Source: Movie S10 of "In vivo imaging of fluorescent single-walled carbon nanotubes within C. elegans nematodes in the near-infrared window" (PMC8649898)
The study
The authors feed DNA-wrapped single-walled carbon nanotubes, which fluoresce in the near-infrared, to wild-type (N2) C. elegans and test them as probes for imaging inside the living animal.

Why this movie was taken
It follows the nanotubes in worms after 4 h incubation with (GT)15-SWCNT. Worms are mounted with levamisole on an agarose pad. Single panel: brightfield (grey) overlaid with near-infrared nanotube fluorescence (red; 730 nm laser excitation, emission above 900 nm, 1 s exposure). 100x objective, 54 frames, printed clock from 0 to 77 s (about 1.5 s per frame); playback is stated as 40 times real time. Scale bar 20 µm. The supplement places the signal in the intestine; the related figure also concerns the terminal bulb of the pharynx, but no structure is labelled in these frames, so the exact region is unsure.

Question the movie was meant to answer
Does the position, shape or brightness of the nanotube signal inside the worm change over time, and if so how?

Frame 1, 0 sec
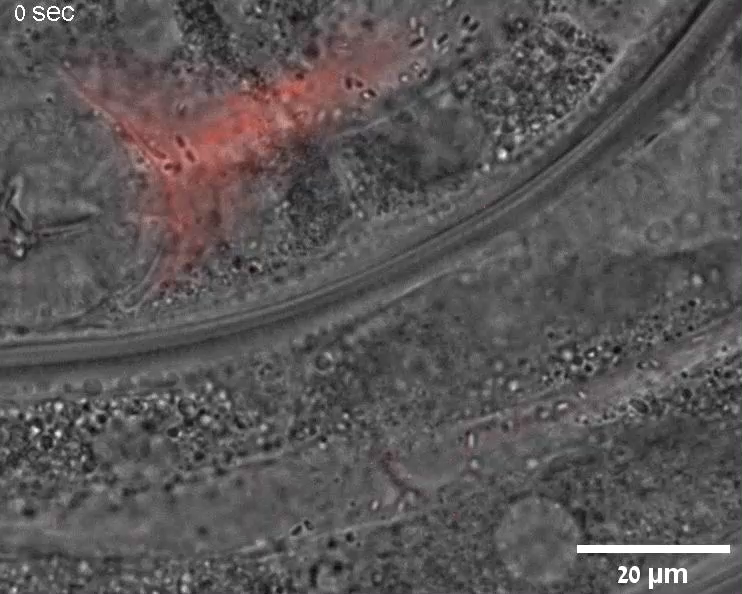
The gut of a paralysed *C. elegans* is holding a dense pool of swallowed (GT)15-nanotubes, most likely where the pharynx hands food to the intestine. The dark, folded structure ahead of the pool resembles the grinder of the terminal bulb, and the nanotube signal flares around the bulb's rear edge, then narrows into a band running back between granule-filled intestinal cells. That funnel shape fits the anterior intestinal lumen, though no structure is labelled.

In feeding worms, pharyngeal pumping draws in bacteria, the grinder breaks them and a valve passes the debris to the intestine. There a single layer of cells absorbs nutrients across microvilli, while rhythmic muscle contractions shift and expel the contents. Rod-shaped bodies about 2 µm long lie within the pool, probably bacteria that escaped grinding. A second body stretch has similar rods along its gut but only faint nanotube signal. It is probably this worm's own hind body folded alongside, as in the companion low-magnification movie (S9), which shows a matching layout in a single folded worm; if so, few nanotubes have reached the gut farther back.

Levamisole activates acetylcholine receptors and locks body-wall muscle in contraction, yet gut movements may persist. The movie therefore tests whether the pool stays put, is pushed along or changes brightness. This one frame cannot separate nanotubes in the lumen from those bound to or taken up by intestinal cells; the soft margins partly reflect out-of-focus light.

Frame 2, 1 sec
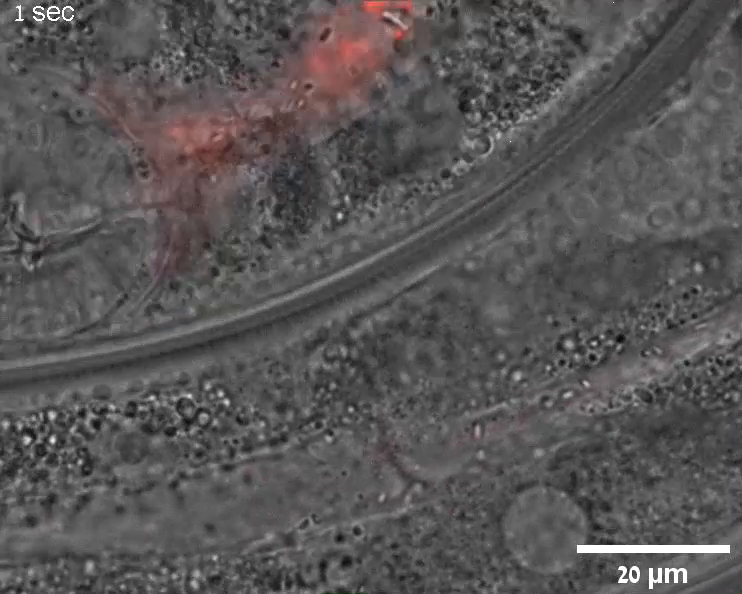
The gut contents rearrange within about a second, which suggests that many of the nanotubes are loose in the lumen and carried by bulk flow. The continuous band behind the bulb has split into two concentrations, one just behind the bulb and a brighter one farther back along the gut, with a thinner, dimmer stretch between them. The rear pool now reaches the edge of the view, so some contents have probably left it. Signal along the bulb's rear edge has faded, and the rod-shaped bodies there have changed position. Uptake by intestinal cells would be too slow to explain this, and the folded-back body stretch keeps its faint signal, which argues against a general change in illumination.

A fine line now runs from the grinder to the pool, probably the channel through the pharyngeal–intestinal valve, which supports the earlier placement. The intestine has little muscle of its own here, so residual body-wall or pharyngeal contraction probably squeezed the fluid. The gut wall also changed shape and depth while the folded-back stretch moved less than 1 µm, so one interval cannot distinguish net backward transport from sloshing or from tissue tilting through focus.

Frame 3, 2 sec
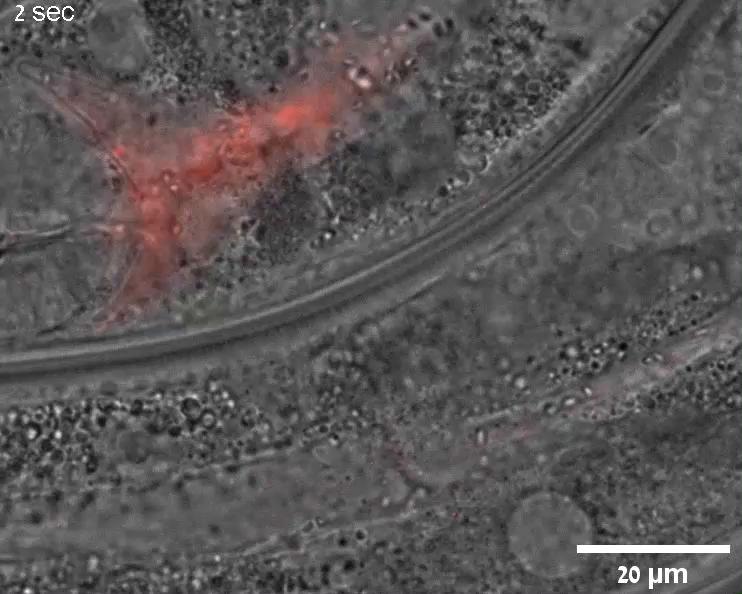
The gut contents have surged back toward the pharynx, so the earlier split now looks more like sloshing than net backward transport. The two concentrations have rejoined into a nearly continuous band, whose brightest part lies at least 10 µm nearer the bulb than the rear pool did. Nanotube signal has also returned along the bulb's rear edge, out to both corners of the funnel, and a compact bright spot has appeared on that edge.

The terminal bulb has moved headward by about 4–5 µm, carrying the grinder mostly out of view, while this worm's body wall and the folded-back stretch barely shifted. The pharynx is therefore sliding within the body rather than the whole worm drifting. Its retreat probably opens space behind the bulb and draws fluid forward, driven by pharyngeal muscle or by contraction nearer the head, outside this view. Refocusing could account for some of the brightening, but not for the bulb's displacement. Nothing here shows nanotubes passing back through the valve.

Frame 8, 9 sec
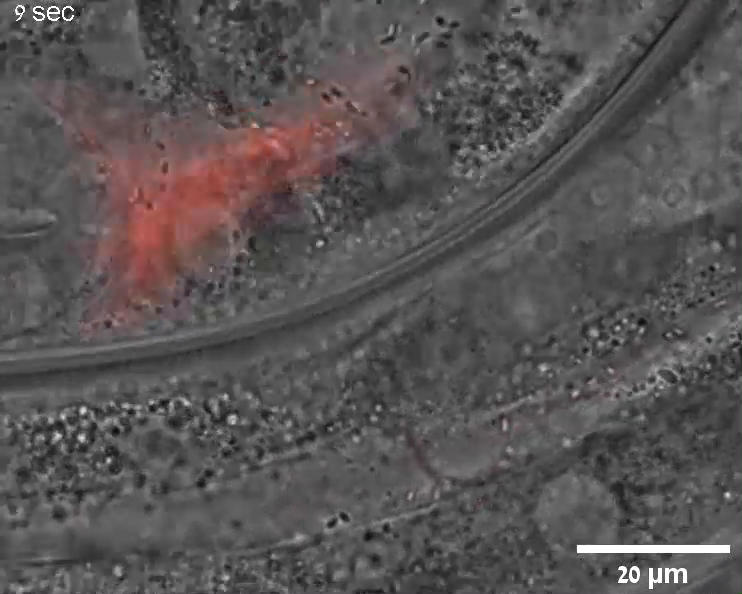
The gut contents stay almost still for about six seconds, then the tissue shifts abruptly between 8 and 9 s. During the quiet phase the same rod-shaped bodies keep nearly the same places, the compact spot stays on the bulb margin and the nanotube band holds its shape, so there is no steady flow toward the tail.

After the shift, the nanotubes appear brightest just behind the bulb, roughly 20 µm ahead of the earlier peak, yet the rods there move only 1–2 µm. Bulk flow should have carried both together, so the signal probably changed because the pharynx and gut tilted or deformed, bringing a different depth of the pool into view; the spot, too, is lost. The bulb's sharp rear outline has disappeared and its central lumen now ends farther headward as a lens-shaped slit, possibly a pharyngeal contraction. The folded-back stretch moved by about 3–4 µm the opposite way, so this is more than uniform sample drift. My earlier sloshing explanation is therefore less secure; some of those changes may also have been tissue moving through focus.

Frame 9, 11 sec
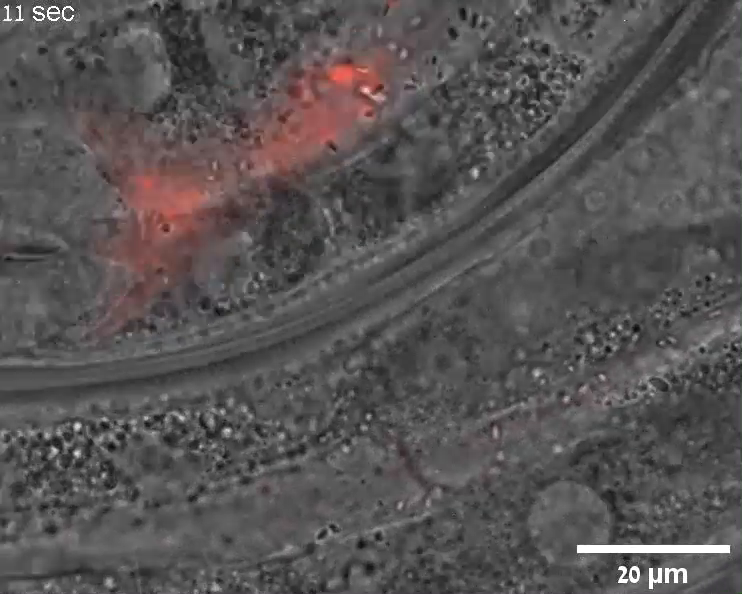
The anterior gut is moving again: its lumen now looks pinched about 10 µm behind the bulb, dividing the nanotube pool into a pocket against the pharynx and a wider pouch farther back. The brightest signal has shifted to the far end of the pouch, and the rod-shaped bodies are scattered through it in a new arrangement. This two-pool pattern resembles the one at 1 s, so the gut is probably being deformed repeatedly rather than emptying steadily.

The bulb's rear edge is clearer and its upper side lies several micrometres farther back, so the pharynx may be pressing into the funnel and pushing fluid tailward. Rearrangement of the rods makes real movement of contents more likely than at 9 s. However, a large pale sphere beside the lumen, probably an intestinal nucleus, has sharpened and the body wall has shifted 2–3 µm. Tissue has therefore also moved through focus, and some of the apparent split and brightening may come from that. The folded-back stretch moved less, and its signal stays faint.

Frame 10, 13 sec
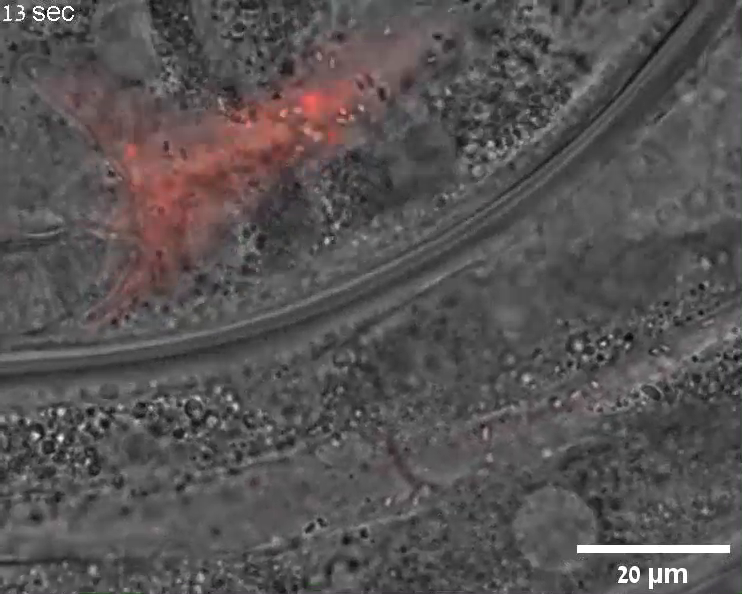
The anterior gut relaxes from its pinched state, and the two nanotube pockets merge again into one funnel running from the pharynx into the intestinal lumen. Nanotubes now fill the former constriction, and the brightest patch lies about 6 µm nearer the bulb, if it is the same clump. The nearby body wall and pale nucleus moved about 3 µm in a different direction, so whole-worm drift alone cannot explain this. The rod-shaped bodies have also regrouped around the bright patch, which supports mixing of the contents.

The bulb's upper rear corner has moved several micrometres headward, the fine channel behind its slit is visible again, and a compact bright spot again sits at the bulb margin. Probably the pharynx eased its pressure on the funnel, letting fluid flow back into the gap, much as at 2 s. A second split and rejoining favours reversible sloshing over steady emptying, although refocusing still contributes. Faint signal extends farther back along the gut, but one frame cannot show net transport. The folded-back stretch stays dim.

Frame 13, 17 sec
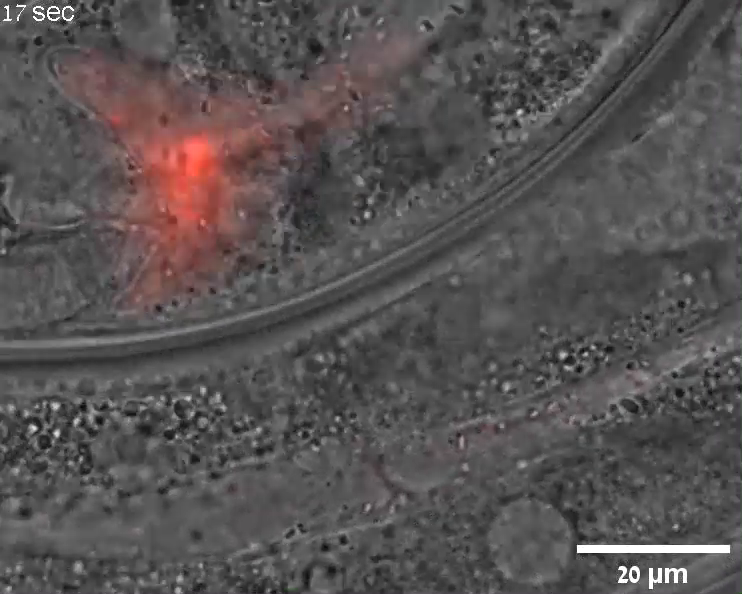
The gut contents pile up against the pharynx. For two seconds the brightest nanotube patch creeps only about 4 µm toward the bulb while the visible tissue stays still, then between 15 and 17 s the peak appears about 13 µm farther headward, in the middle of the funnel, while the lumen behind dims and looks narrower. Signal near the bulb rises by about half and falls by nearly half farther back. The rods clustered around the earlier patch are no longer recognisable there, which fits contents being displaced, though the new peak may be a different clump.

The bulb moves 3–4 µm tailward, bringing part of the grinder back into view, while the folded-back stretch shifts about 3 µm the opposite way, so sample drift alone cannot explain this. My rule that an advancing bulb pushes fluid tailward now looks too simple. Probably the gut wall behind squeezed contents forward as the pharynx advanced, compressing the pool between them; a thicker or better-focused pool would also look brighter. A forward surge like this also opens the defecation cycle, when muscle near the tail contracts (PMC9492717), but no such contraction can be seen here. Repeated returns still favour loose nanotubes shuttling locally, with no clear net transit or passage back through the valve.

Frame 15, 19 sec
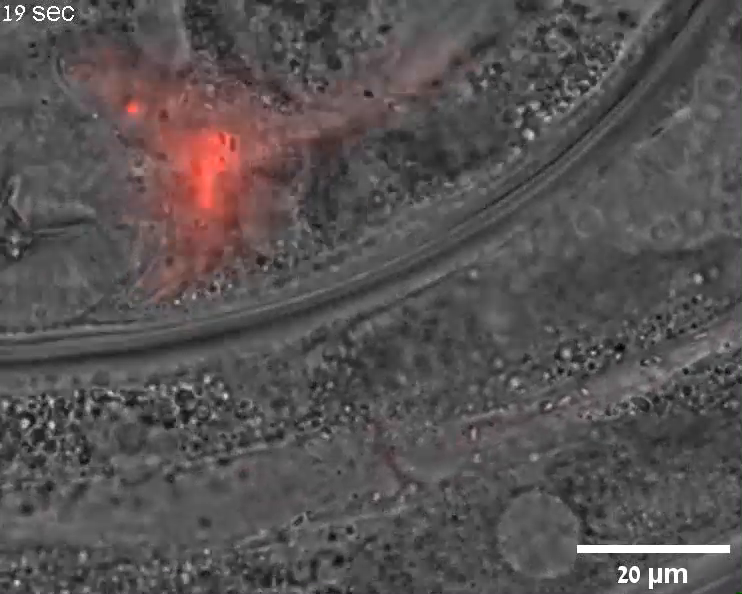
The nanotube pool stays packed behind the pharynx instead of springing back as it did at 2 and 13 s. It barely changes until 18 s, then tightens into a sharper streak across the funnel by 19 s. Its brightest part moves only about 2 µm, much like this worm's grinder and the folded-back stretch's large pale nucleus, so most of that displacement is probably sample movement.

The funnel does deform a little: signal thins between streak and bulb, the gut lumen behind stays narrow, and a pair of rods that lay beside the bright patch now overlaps its edge. Probably the bulb and gut wall are still squeezing the pool, although refocusing could also sharpen it.

The compact spot at the bulb's rear margin brightens to a sharp point, roughly 1 µm across. It is perhaps a nanotube aggregate coming into focus. A similar spot has sat on this margin on and off since 2 s, which hints at attachment to the lining, if it is the same spot. There is still no clear transit along the gut.

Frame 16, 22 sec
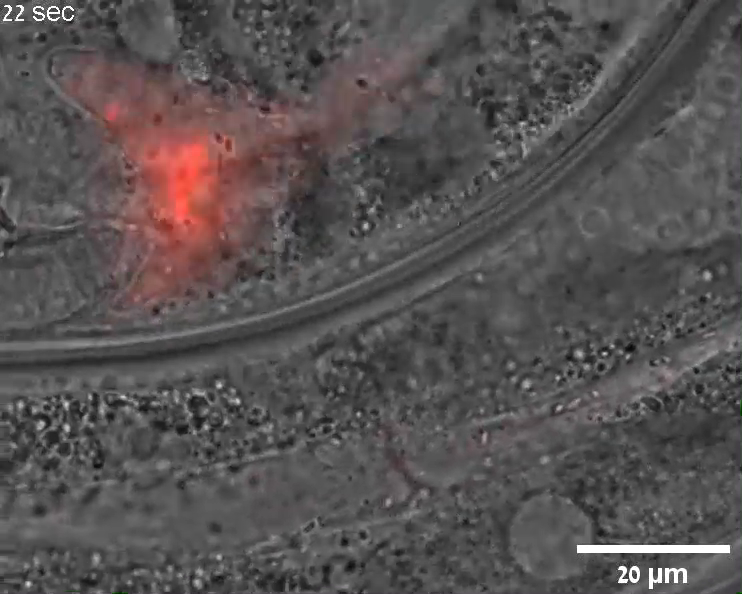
The pharynx slides headward again, and the nanotubes pressed against it go with it. The grinder retreats about 2 µm, while the bright patch and the compact spot at the bulb margin each move about 3 µm the same way. The folded-back stretch's large nucleus shifts about 1.4 µm in the opposite direction, so sample drift cannot explain this.

The squeeze seen at 19 s partly eases: the streak broadens, signal fills the funnel corners, and the gut lumen behind looks wider. As at 13 s, the retreating bulb probably gives the pool room, although the bulb's crisper outline shows that focus has changed too.

The pair of rods beside the patch moves only about 0.5 µm and no longer overlaps it, so the patch and rods probably lie at different depths, or the patch clings to the bulb or valve. The spot's travel with the margin strengthens the case for attachment. The valve channel now clearly reaches the pool, but shows no obvious signal towards the grinder, so backflow into the pharynx remains unsupported.

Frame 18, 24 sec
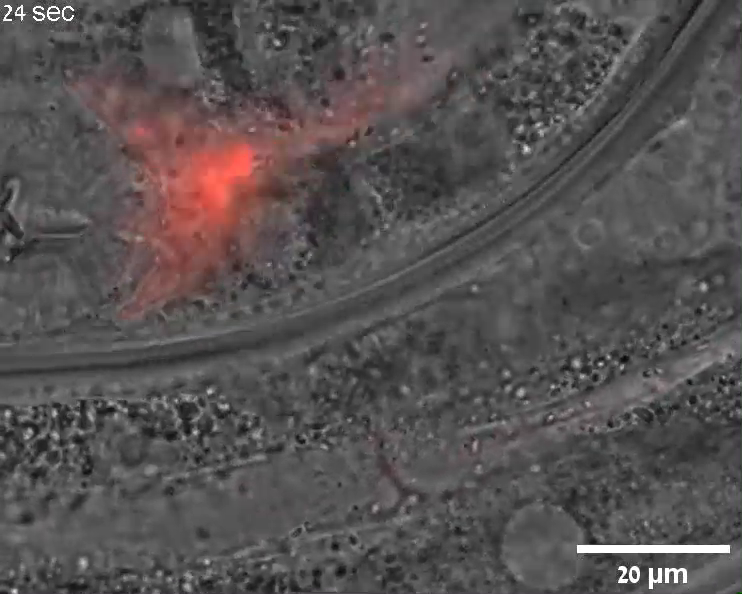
The pharynx swings tailward again, and the nanotubes at its rear margin go with it. The compact spot moves about 3.5 µm by 23 s and roughly 1 µm more by 24 s, while the bright patch advances about 5 µm in two similar steps. The grinder comes further back into view, and the folded-back stretch's large nucleus drifts about 1.5 µm the other way. The spot has now followed the bulb region in both directions, so attachment to the lining looks more likely.

The patch does more than ride along: its upright streak becomes a wedge with a lobe pointing into the gut lumen, and the nanotube band behind it looks brighter. Probably the bulb is pressing on the funnel and nudging loose contents tailward. However, the pair of rods stays put until 23 s and then cannot be identified, and the bulb outline blurs as tissue changes depth, so a new optical slice could explain part of the reshaping. Net transit remains unproven.

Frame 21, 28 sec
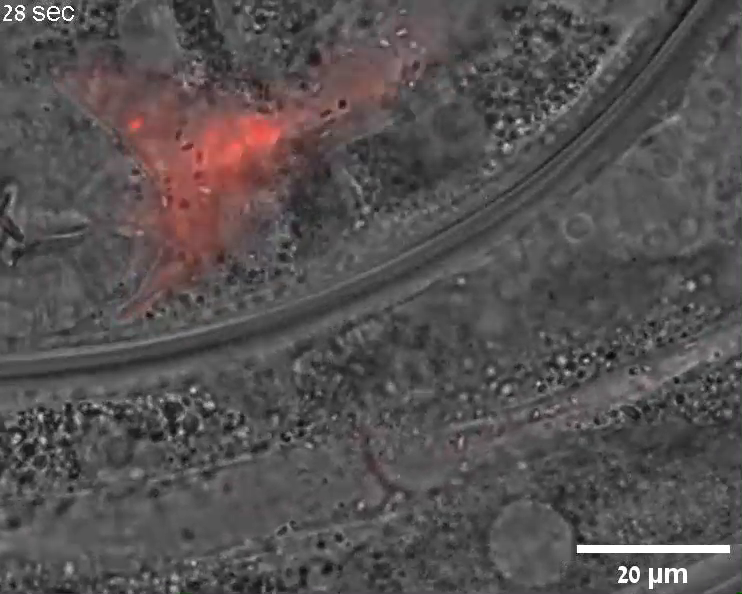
The nanotube patch comes loose from the bulb's movements and spreads into the gut entrance. Its brightest part advances about 6 µm tailward by 27 s, then slips back by about 2 µm at 28 s, and the wedge becomes an oblong streak. The grinder barely moves and the compact spot shifts only about 1 µm headward, so the earlier idea that the patch clings to the bulb or valve looks weaker, while attachment of the spot remains plausible.

Between 24 and 26 s, the granule-filled intestinal wall slides 2–3 µm headward as the patch moves the opposite way, yet the folded-back stretch stays nearly still. Local gut deformation is therefore likely, with the lumen probably opening behind the funnel and taking in loose contents. Between 26 and 27 s the visible tissue and rods do not move at all while the patch advances at least 3 µm more, so loose nanotubes are probably still flowing, unless their signal was recorded at a slightly different moment from the tissue. Rods at the gut entrance then shift at 28 s, so rods and patch do not travel together. Sharper rods and bulb margin show that focus has changed too, which leaves net transit unproven.

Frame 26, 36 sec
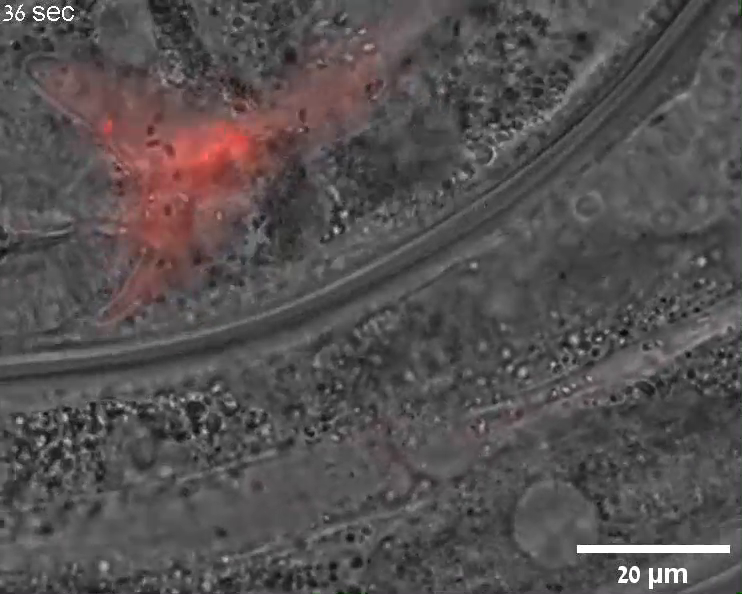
The gut contents make another out-and-back excursion and finish about where they began relative to the pharynx. By 31 s the brightest nanotubes stretch about 6 µm tailward, tapering into the lumen, while the compact spot at the bulb margin moves only about 2 µm. Between 33 and 35 s everything snaps headward: the grinder by about 3 µm, the spot by 4 µm and the patch by 9 µm. The patch shortens again, and its distance from the spot returns to roughly its 28 s value. My impression at 28 s of contents spreading into the gut therefore looks temporary.

The rod pair in the funnel stays closer to the spot than to the patch, so pulling back of the bulb cannot explain the patch's whole motion; the lumen probably stretched and recoiled, with refocusing contributing. The spot's attachment gains support. The folded-back stretch's nucleus moves about 5 µm the opposite way during the snap, excluding uniform drift. If this is one worm folded on itself, a single shift of tissue along the body would look reversed in the two stretches. The folded-back gut stays dim.

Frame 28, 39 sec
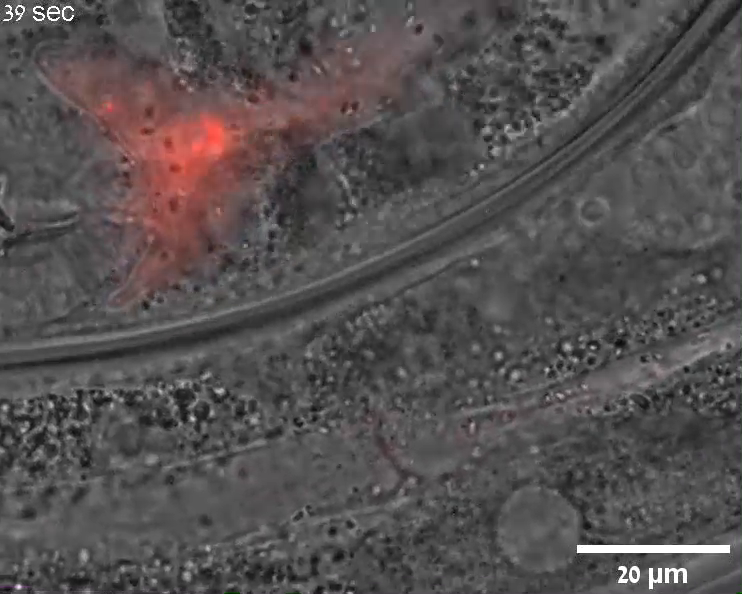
The anterior gut squeezes its contents against the pharynx again. Little changes until 37 s, when the far end of the nanotube patch extends about 1 µm tailward. By 39 s the elongated patch has contracted into a compact clump whose far end lies about 4 µm headward, while the bulb's rear corners shift 2–3 µm tailward and sideways and more of the grinder appears. Bulb and contents therefore converge, as at 17 s: the pool dims just behind the clump and fills in towards the valve, probably because the gut wall narrows there as the bulb advances. The folded-back stretch's nucleus moves about 2 µm the other way, ruling out uniform drift, but refocusing may sharpen the clump.

The compact spot ends about 1 µm farther from the bulb margin and moves much as the nearest rod does, so my case for its attachment is weaker. Reversible packing still fits better than net transit.

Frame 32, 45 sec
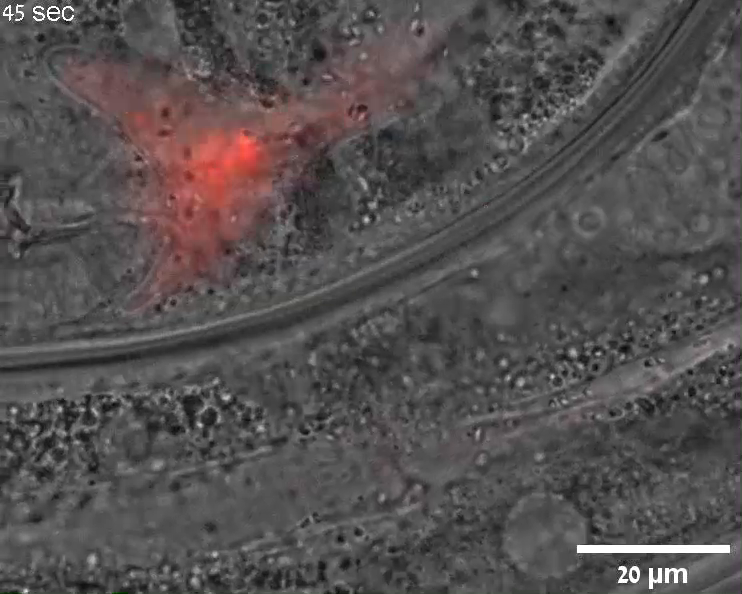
The anterior gut deforms and springs back, returning its contents to almost the same arrangement. By 41 s the nanotube patch splits into two lobes, the lumen behind narrows and dims, and the rods near the patch rearrange or leave focus. At 44 s the patch is compact again, and at least five rods in the funnel have resumed their spacing. By 45 s these rods and the bulb margin sit roughly 2–2.5 µm tailward of their 39 s places, about 1 µm of which may be drift.

This recovery fits a viscous pool squeezed and released, where reversing the deformation retraces the flow, better than the free mixing I suggested at 13 s. Refocusing could mimic part of it.

The patch and compact spot both move farther, about 4.5–5 µm, with their separation almost unchanged. Signal at another depth, or brightfield and fluorescence recorded at slightly different moments, could explain that shared offset, so my earlier comparisons of rod and patch motion are less secure. Net transit remains unsupported.

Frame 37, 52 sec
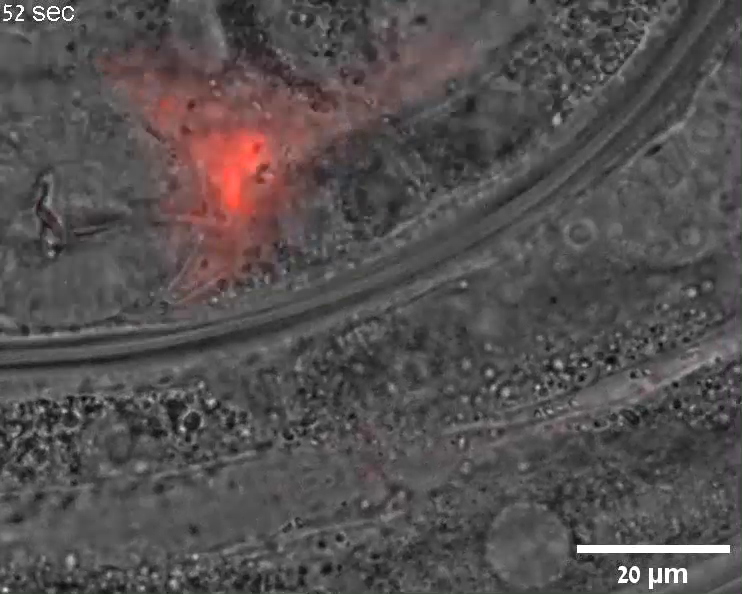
The anterior gut settles for a few seconds, then the pharynx thrusts tailward into the funnel. By 46 s the nanotube patch draws together into an upright wedge about 5 µm closer to the bulb relative to the nearby rods, and it barely changes through 49 s. Between 50 and 52 s the grinder, bulb margin, compact spot and a rod pair all move about 3–4 µm tailward, while the patch moves only about 2–3 µm and the folded-back stretch's large nucleus shifts nearly 2 µm the other way. Uniform sample drift is therefore excluded.

The bulb probably closes on a pool held back by the gut wall behind it, as at 17 and 39 s: the patch tightens, and the neck and lumen behind dim. Blurring of the bulb's upper corner and newly sharp rods beside the patch show that focus changed too, so the dimming is not evidence of emptying.

The spot again follows the bulb margin, but so do the loose-looking rods, so this does not establish attachment. Local, reversible packing still fits best.

